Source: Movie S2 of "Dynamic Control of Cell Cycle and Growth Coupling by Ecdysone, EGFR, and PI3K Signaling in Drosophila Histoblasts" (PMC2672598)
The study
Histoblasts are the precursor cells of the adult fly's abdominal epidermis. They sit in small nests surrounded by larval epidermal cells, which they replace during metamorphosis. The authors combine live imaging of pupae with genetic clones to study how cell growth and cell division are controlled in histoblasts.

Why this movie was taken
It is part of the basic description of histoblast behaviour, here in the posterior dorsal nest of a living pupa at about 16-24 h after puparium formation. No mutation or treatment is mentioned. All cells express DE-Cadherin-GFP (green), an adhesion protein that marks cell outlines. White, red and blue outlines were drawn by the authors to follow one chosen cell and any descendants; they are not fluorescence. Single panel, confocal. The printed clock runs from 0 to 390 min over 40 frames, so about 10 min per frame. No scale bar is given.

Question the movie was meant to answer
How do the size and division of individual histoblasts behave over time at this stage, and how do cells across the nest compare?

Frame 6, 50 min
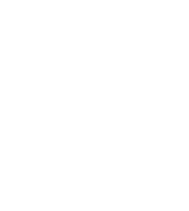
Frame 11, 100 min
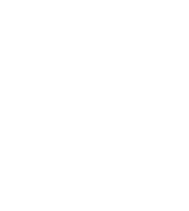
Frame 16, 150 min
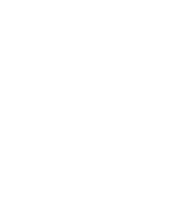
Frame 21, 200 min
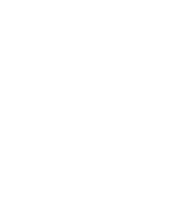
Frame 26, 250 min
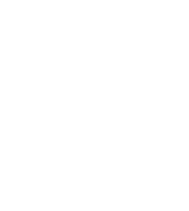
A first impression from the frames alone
A persistent rosette of tiny cadherin-rich cells changes shape but does not expand like its neighbours. Seen: from about 40-50 min a few very small, strongly outlined profiles form a rosette. It is clearest near 110 min, becomes a narrow linear streak at 210-240 min, and remains as a compact patch to 390 min. Histoblasts around it round, divide and regain area. Inference: these cells could be held in sustained apical constriction, as delaminating cells, sensory precursors, an attachment site for a muscle or trachea, or a mechanically crowded spot. Its duration, over 5 h, is far longer than a single extrusion should need, which makes an anchored or specified group attractive.

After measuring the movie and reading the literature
Small bright cells stay small for hours
In one developing fly abdomen, two cells in a bright knot stayed about a third to a half of the usual size for at least four hours while nearby cells grew and divided, and one cell beside them narrowed until it could no longer be outlined.

What cannot be tested comes first: there are no z-sections, no fate or death markers and only one pupa with junction label. So what the knot is, and whether any cell moved inward, stays open.

What is seen is a bright knot of about five or six small cells inside the nest. From frame 6 to 40 its hand-centred window is brighter than all other sampled windows in 34 of 35 frames. That sample does not include a second bright site higher in the image. Cells in the knot mostly measure 46-106 square pixels, against medians of 178-286 around it. A tenth of surrounding segments fall below 73-168, so small size at one moment is not unusual; its duration is.

Two knot cells were followed by eye. Both lie below the nest median in 31 of 31 measured frames. Only one has trustworthy areas, with 28 usable values, and the segmentation leans towards small values. An earlier run with different settings agrees for frames 6-16. Identity is convincing for four hours and only probable to about five. The authors' outlined sisters grew from 144-186 to about 300 square pixels in about three hours, after an initial dip. They were measured from drawn outlines, so the contrast is approximate, and a same-method control was not run.

The first reader's streak at 210-240 min is partly another cell. It measures 277 square pixels at frame 14, narrows unevenly from 13 to 5 pixels, and becomes a bright spot that still shows at frames 27-28. This resembles delamination from above, but only one such cell was followed. A second site also shrinks, with partly failed areas.

I favour prolonged apical constriction within ordinary low-level delamination, at about 40%. The source paper reports about 5% delamination in wild-type clones. Against this, none of the knot's own members was followed to disappearance, and the two followed cells stayed for hours. The fall from five or six profiles to three is an eye count. Crowding or a shallow fold, about 30%, and a specified or anchored group, about 20%, remain live.

Figure S1B and the movie legend follow one lineage and do not show the knot. The nearest paper opened, on E-cadherin movies of the same tissue, reports little extrusion and smaller cells in the anterior nest centre. What may be new is only the long hold of individual cells in one group. Searches were narrow, and that paper's movies could not be viewed. Recurrence could not be tested.

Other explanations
1. Specified or anchored group (sensory or adult oenocyte precursors, muscle or tracheal attachment). For: 2 followed cells stay small, do not visibly divide at 10-min sampling, and keep their place. Against or missing: no marker, no second pupa; a second site shrinks elsewhere. About 20%. 2. Passive crowding, or a small fold or pit seen in projection. For: neighbours round up beside it, cluster interiors are hazy in frames 16-17 and 31, a fold would also concentrate junction signal. Against: closed polygonal outlines at frames 6-15 and 18-24. Needs z-sections. About 30%. 3. Imaging artefact. Against: same place in 35 consecutive frames with sharp neighbours; saturation affects only peaks. About 5%. 4. Other, such as recent daughters with a growth defect, about 5%: the cluster appears at frames 4-6 where large round cells stood. Lack of time alone does not explain it, as the outlined sisters grew within about 3 h.

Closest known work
Nearest: PMC8967408 (opened, keyword passages): E-cad::GFP movies of dorsal nests from 16 h APF; extrusion contributes minimally; cells in the anterior nest centre have smaller apical areas than at the periphery; sensory precursors used for time alignment. Same tissue, label and age; that position effect may itself explain part of the small size. Left as possibly new: individual cells staying at about a third of the median for 4-5 h in one group. Its movies and supplement could not be viewed, so it may contain such groups. PMC2672598 (source, opened by keyword): about 5% wild-type delamination; no cluster or duration. PMC3415437 (opened by keyword): A7 male histoblasts constrict and extrude at about 35-50 h APF; later and segment-wide. The segment of Movie S2 was not found. PMC3314956 (opened by keyword): constriction and delamination of larval cells. PMC4917198, PMC10926422, PMC8335404, PMC4538364 (opened by keyword): nothing matching. PMC11472926 (search opening only): clustered death of larval cells.

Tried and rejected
One unchanging object: rejected, as the streak includes a separate cell. Newborn daughters recruited at frames 32-34: dropped; the bright small cells link better to the earlier pair, by eye. Ring body at frames 29-31 as remnant of the lost cell: undecided; it appears beside the last bright spot but then moves about 14 px. Discarded areas: lower cell at frames 20 and 24-26, second site at 35-36 (leaks). Not run: the forced-seed segmentation on the authors' sisters as a same-method growth control, a blinded recount of cluster members, and a null that includes the second site. Recurrence in S3 and S6: impossible with their labels. Searches for oenocyte, sensory and tendon precursors gave no match, but the index is narrow.

